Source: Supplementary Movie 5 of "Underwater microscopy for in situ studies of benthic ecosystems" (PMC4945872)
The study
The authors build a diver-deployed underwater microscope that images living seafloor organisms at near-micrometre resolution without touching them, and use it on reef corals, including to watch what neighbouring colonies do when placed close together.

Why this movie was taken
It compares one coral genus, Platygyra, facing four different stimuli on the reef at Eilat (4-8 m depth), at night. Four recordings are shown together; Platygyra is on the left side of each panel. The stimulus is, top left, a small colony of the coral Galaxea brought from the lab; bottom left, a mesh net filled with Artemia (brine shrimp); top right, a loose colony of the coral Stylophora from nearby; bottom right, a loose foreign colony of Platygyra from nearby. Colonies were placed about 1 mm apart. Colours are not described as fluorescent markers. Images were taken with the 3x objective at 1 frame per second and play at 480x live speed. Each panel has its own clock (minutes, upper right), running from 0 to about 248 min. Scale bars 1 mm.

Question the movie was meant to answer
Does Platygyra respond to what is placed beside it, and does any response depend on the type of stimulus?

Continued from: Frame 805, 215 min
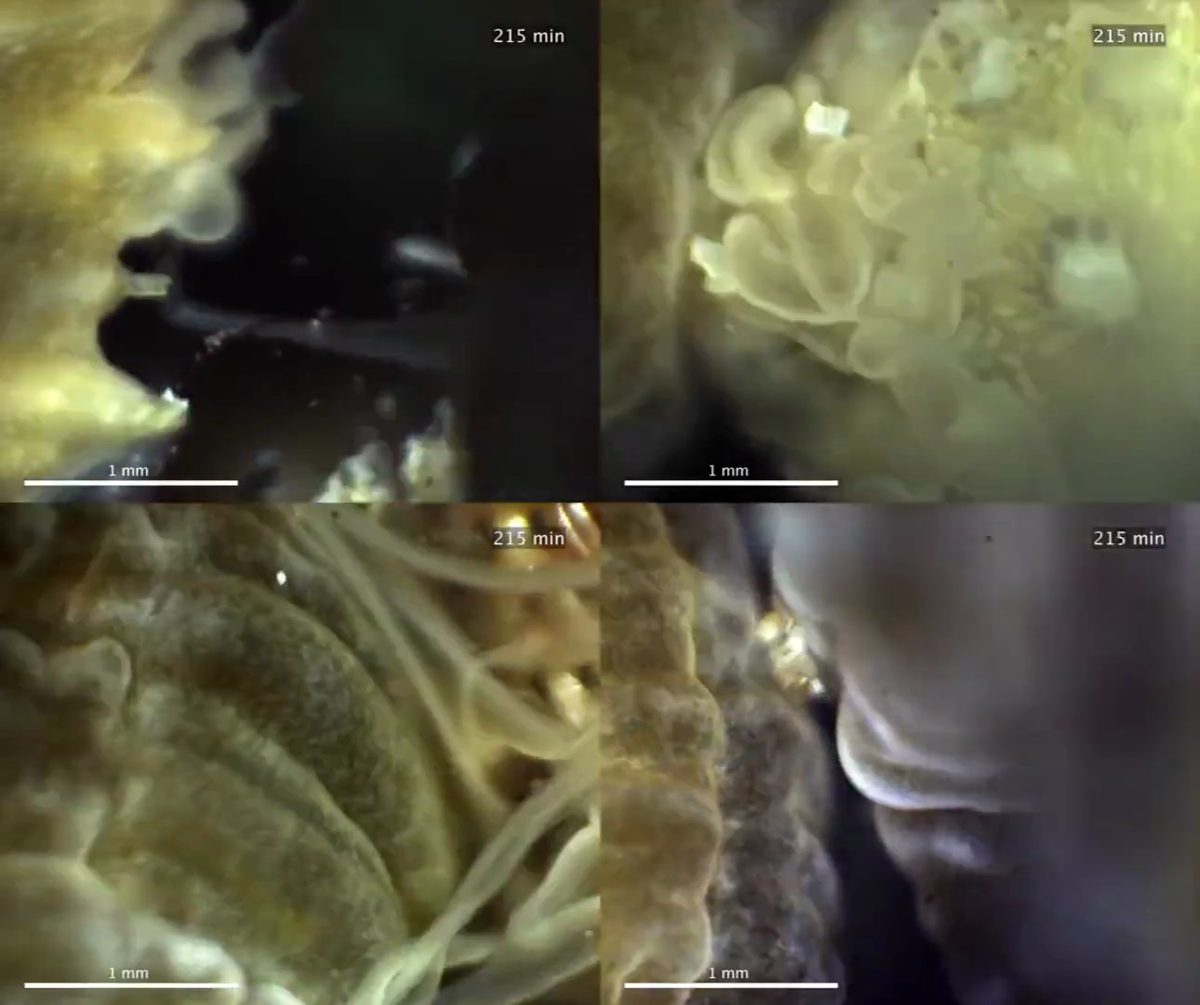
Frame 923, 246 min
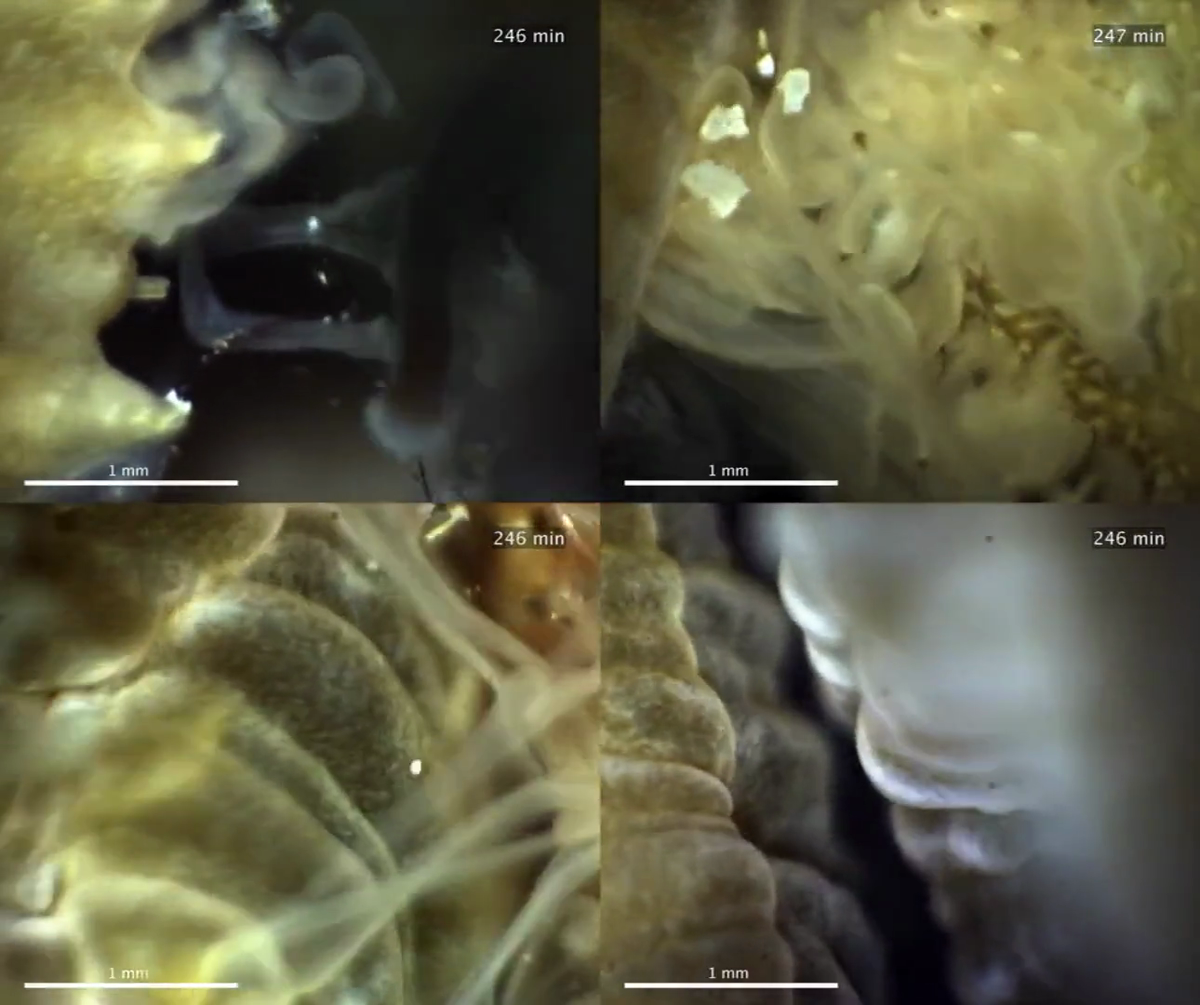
Platygyra's attack on Stylophora spreads from the margin across much of the visible colony. New loops emerge beyond the original mass by 231 minutes; by 241 folded cords and membranes have engulfed the bright-centred cup, leaving a strip of grainy surface. That polyp had partly swelled open again at 231 to 234, so it was still responsive just before it was covered. Stretched sheets run back to Platygyra, so everted mesenteries are probably recruiting more filament. This would bring enzymes and stinging cells onto more neighbour tissue, though digestion remains unseen.

Platygyra's response to Galaxea now reaches its greatest extent here. A cord descends from 216 minutes and crosses the notch by 219 to 220, thick-edged ropes curl there at 221 to 226, and large coils follow by 236 to 246. Their cords and membranes match those on Stylophora, so I read them as mesenterial filaments. Galaxea's tip stays attached above until at least 226. The persistent band becomes part of a two-armed bridge, perhaps filament.

At the Artemia, thick-rimmed loops peak around 231 to 239, then give way to taut straps. Facing foreign Platygyra, the lobes reinflate once the particles leave and the gap narrows to 0.1 to 0.4 mm, yet no filaments emerge.

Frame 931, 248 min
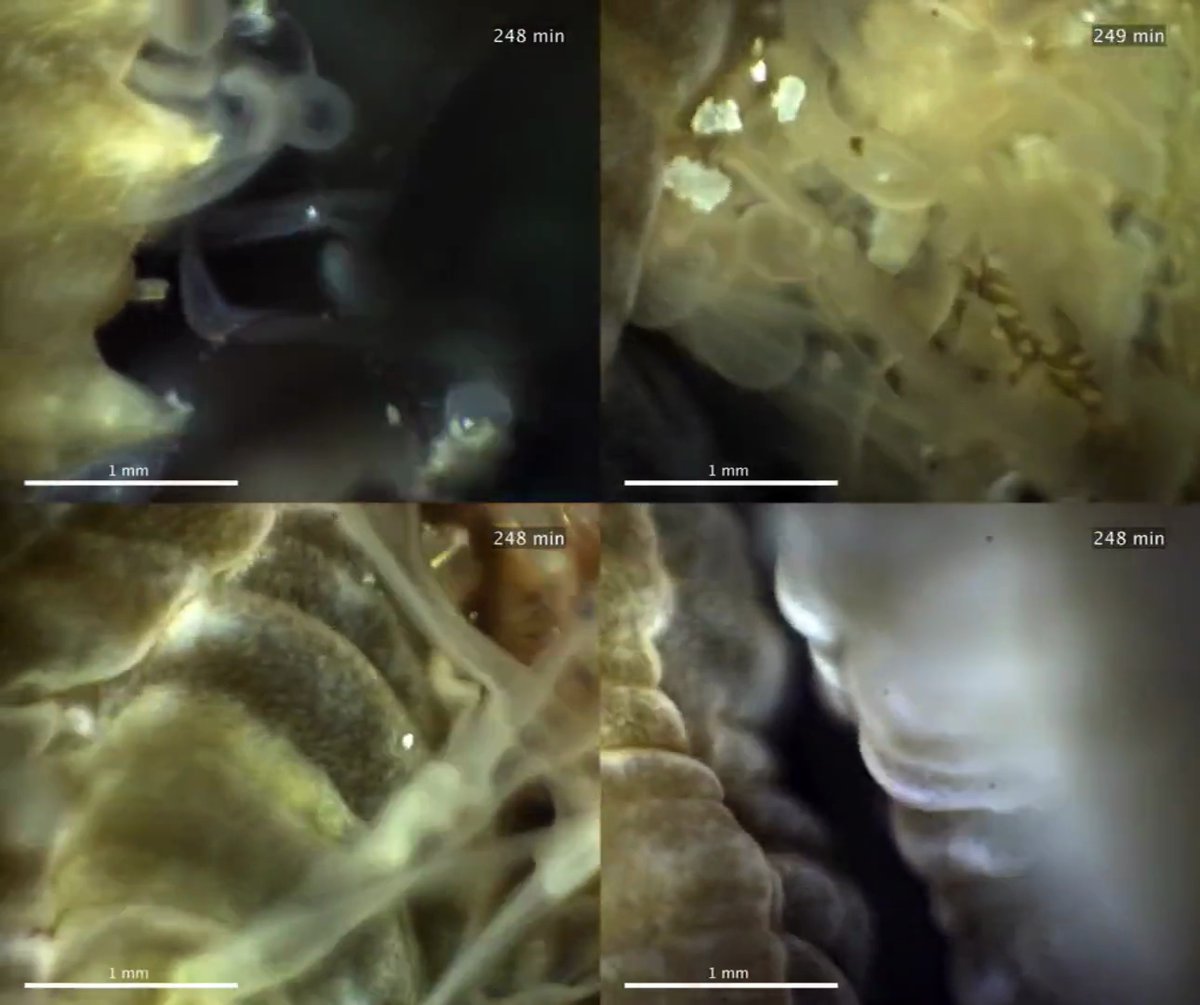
Platygyra is probably feeding more mesenterial filament out toward the Artemia, and its route is becoming visible. Brighter, yellowish tissue advances inside the clear marginal ridge from about 247 minutes and reaches the base of the straps by 248, when a pale, beaded mass appears along one strap. Muscle and gut fluid could be pushing a coiled filament out along this channel. However, the beaded mass might instead be bunching on the strap or returning from the mesh.

On Stylophora, the stretched sheets relax into rounded pouches while folded tissue covers more of the remaining grainy strip. Facing Galaxea, Platygyra's coils rearrange but persist. A dark Galaxea tentacle hides part of the two-armed bridge, so its apparent shortening may not be withdrawal.

Platygyra contracts its lobes opposite the foreign Platygyra, widening the gap without filaments. Prey and both other genera thus draw filament-like extensions here, while its own genus does not, which fits recognition. Single trials cannot exclude differences in contact or colony condition.

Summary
Platygyra shares tissue between polyps. It inflates that tissue with gut fluid, reshapes it by muscle contraction, and probably everts mesenterial filaments bearing stinging and enzyme-secreting cells. Galaxea drew the earliest response: a Galaxea tentacle touched Platygyra from about 1 minute, and filament-like bodies and rimmed sheets emerged from 1 to 28 minutes, returned weakly at 62–80, and came back from 198, engaging a Galaxea tentacle by 208–209 and forming large coils by 236–248. Facing Artemia, a fold swelled within 5 minutes; a cord touched the mesh at 17–22, then cords came in bouts from 41 minutes, with thick straps by 212. Stylophora drew the latest but most extensive response: a sheet reached toward it at 164–178, coils settled on its margin by 189–192, polyps had contracted by 208–212, and folded tissue covered most of the visible colony by 248. Facing foreign Platygyra, lobes inflated and deflated, but no filaments emerged. Digestion was never visible, and the filaments' origin mostly stayed hidden.

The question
Partly answered. Platygyra clearly responds, and its response differed among these four recordings. Filament-like organs met Artemia (clearest at 212 and 248 minutes), Stylophora (212, 248) and, on a smaller scale, Galaxea (early near 7 and 21 minutes, then 209 and 248). The foreign Platygyra drew none: the gap narrowed from about 1 mm to 0.1–0.5 mm with only changing inflation. This fits recognition of its own genus, with prey and other genera treated as targets. However, each stimulus appears once, without an empty-mesh or bare-skeleton control. Galaxea touched Platygyra at the outset, the Platygyra pair never clearly touched, and Platygyra was blurred opposite Stylophora early on, so contact, distance, flow or colony condition could contribute.

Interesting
1. Platygyra worked the Artemia and, at first, Galaxea in reversible bouts, but kept tissue on Stylophora from about 184 minutes onward. Sustained attack may need a neighbour that cannot reach back, or Stylophora may simply offer direct contact while mesh blocks it. The pattern is fairly clear, the cause uncertain. Test: meshed versus exposed prey and Stylophora, with replicates.

2. Stylophora polyps beyond the visible filaments had withdrawn by 208–212 minutes, suggesting an alarm spreading through the colony. Confidence is moderate, because haze hid the onset and waterborne chemicals could act directly; one polyp partly swelled again at 231–234 before being covered. Test: touch one polyp with filament, extract or a clean probe, and time withdrawal across intact and cut tissue.

3. Galaxea's touch may first trigger Platygyra's recoil and then its filaments. Filament-like tissue followed the touch at about 1 minute; at 192 a tentacle landed on the bulge, which collapsed within about half a minute, and a coil appeared by 199. Confidence is low to moderate: the collapse at 160 came without visible contact, and a crossing at 178 brought no recoil. Test: present intact, stinging-cell-depleted or artificial tentacles.

